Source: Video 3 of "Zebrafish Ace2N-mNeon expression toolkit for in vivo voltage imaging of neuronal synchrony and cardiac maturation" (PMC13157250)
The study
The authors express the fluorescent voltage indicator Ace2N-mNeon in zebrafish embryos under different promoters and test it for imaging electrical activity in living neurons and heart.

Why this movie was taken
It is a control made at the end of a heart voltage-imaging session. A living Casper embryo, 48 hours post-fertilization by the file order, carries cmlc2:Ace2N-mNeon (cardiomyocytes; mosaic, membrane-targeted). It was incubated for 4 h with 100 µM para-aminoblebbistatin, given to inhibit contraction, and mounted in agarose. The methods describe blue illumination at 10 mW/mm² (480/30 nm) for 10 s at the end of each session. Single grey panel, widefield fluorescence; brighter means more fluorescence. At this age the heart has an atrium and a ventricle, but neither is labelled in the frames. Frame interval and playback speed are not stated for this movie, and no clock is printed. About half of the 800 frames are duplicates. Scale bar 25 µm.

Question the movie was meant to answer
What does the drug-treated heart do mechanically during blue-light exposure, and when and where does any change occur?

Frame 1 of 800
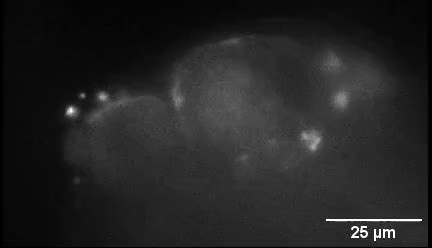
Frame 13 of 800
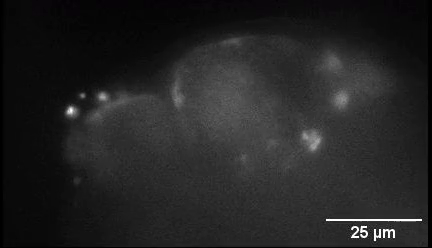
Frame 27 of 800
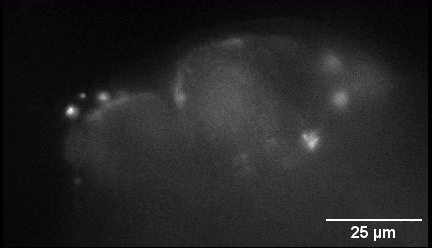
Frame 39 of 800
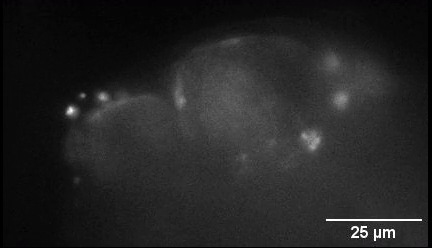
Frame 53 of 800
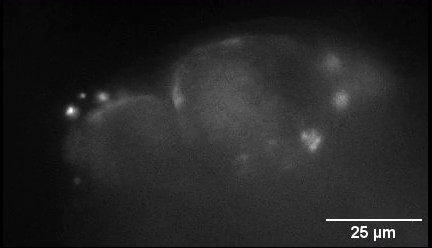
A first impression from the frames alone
The heart beats weakly from the first cycle, with no onset during the recorded light exposure. Seen: the kymograph shows 16 evenly spaced compactions of the cluster, the first near frame 26 and the last near frame 796, and the first is as well formed as later ones. A heart stopped by para-aminoblebbistatin and restarted by light during this recording should begin still. Inference: the block was incomplete after 4 h, or earlier light had already relieved it. The movie alone does not show restoration of contraction.

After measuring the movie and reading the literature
Drugged heart already beating when recording starts
In one movie titled as blue light restoring contraction in a drug-stilled fish heart, the heart is already beating at the start and its beat only grows by roughly a tenth to a quarter, so the restart itself is not recorded.

The deciding test cannot be run: no recording of this heart before blue light is supplied, and no light-on mark appears. What follows is about one heart in one movie.

A 48-hour zebrafish heart, given a myosin blocker for four hours, was filmed under blue light to show contraction returning. The first reader saw it beating from the first cycle. That holds: 15 of 15 complete beats fall every 51.5 file frames from frame 27, with a sixteenth under way at the end. The rhythm is in 7 of 7 labelled regions and absent from the background; walls move 2-3 pixels and the phase advances across the chamber. Both chambers move; the larger is labelled atrium by the paper.

One detail needs correcting. Beats grow slightly: displacement rises 8-25% in 7 of 7 regions, beyond what simulated bleaching and noise produce. Simpler centroid measures were not significant in several regions, and focus drift is not excluded. It is a modest strengthening, not a restart.

The sister movies help. None of 3 restoration movies has a quiescent lead-in, but the 102-hour heart ramps two- to threefold, so the method detects recovery when present. The quiescent 4-day control, 1 of 1, lacks strong beating yet keeps a small heart-rate rhythm.

Matching movie periods to the published voltage traces gives about 100 file frames per second at 3 of 3 ages, so the file covers about 8 of a stated 10 seconds. Brightness falls only 2.6%, without the fast first phase of the 102-hour movie, which loses about 22%. The 25-hour movie also decays slowly, so this comparison is thin.

I favour a recording that begins after contraction had partly returned (about 50%). Incomplete block is close behind (about 36%): the authors concede residual motion, others found the same drug almost, not wholly, suppressive, and the shallow growth fits a heart never still. The drug's spectrum was reported stable under 480 nm light in solution, which makes a control worthwhile but was not a test in hearts.

The source says beating resumed promptly, and neither Fig. 5 nor the supplement plots wall motion or light onset. Partial block with preserved rhythm is known. What remains is a limit on what one supplementary movie proves: it shows a beating heart, not its restoration. Dim red imaging of the same heart before blue light, and a treated heart never exposed, would decide it.

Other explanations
(1) Block never complete in this 48 hpf embryo (about 36%). For: no quiescent 48 hpf movie (the only one is 4 dpf); authors concede residual motion and exclude contracting segments; others report contraction only 'almost completely' abolished by 75 uM at 2 h; slow uptake of this drug; shallow growth. Against: paper states an apparent absence of heartbeat and minimal motion artefacts. (2) Low-light or lower-dose recording rather than the 10 mW/mm2 exposure (about 11%). For: decay of 2.6% resembles low-light Video 1 (3.4%) and is far below Video 4. Against: caption, appendix and supplement call it restoration. (3) Voltage flicker, stage drift or codec imitating beats (under 3%): against it, 2-3 px wall displacement, phase sequence across regions, absent in background. (4) Growth is artefact: bleaching and noise rejected by simulation; slow focus or baseline drift (main PC3) remains possible.

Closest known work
Nearest: PMC11118826 (opened): 3 dpf zebrafish, 75 uM of the same drug; contraction reduced at 1 h, almost completely abolished at 2 h, reversed by washout. Same: graded, incomplete block with persisting rhythm. Different: washout not light, 3 dpf, ventricular area. PMC4886532 (opened): in 6 dpf hearts pulse rate persists while contraction amplitude falls over 3 h; the drug's absorption spectrum in solution hardly changed under 480 +/- 10 nm. Light dose was not compared with the source and reversal in hearts was not tested there. PMC13157250 (source, opened): the same movie, shown as restoration. Left as new: only that this one file has no onset and shows a modest amplitude rise. PMC7264405 seen as abstract only.

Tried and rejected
First tracking script failed on a library argument; replaced. Stage drift or codec pulsing: no 51.5-frame rhythm in background. Voltage-only flicker: walls displace 2-3 px. Bleaching and noise as the source of amplitude growth: simulated, rejected. Growth from a codec-softened first cycle: persists without cycle 1. Centroid harmonics as a growth measure: noisy, several nulls, reported. Exposure onset from brightness: no step found. Sensitivity in Video 1: injected motion of 1 px recovered in every region on at least one axis, 0.5 px in some only; so Video 3-sized beating would be seen, but zero motion cannot be claimed. Positive control for a rise: Video 4, detected. Not runnable: same heart before light; unexposed treated heart; vehicle heart.

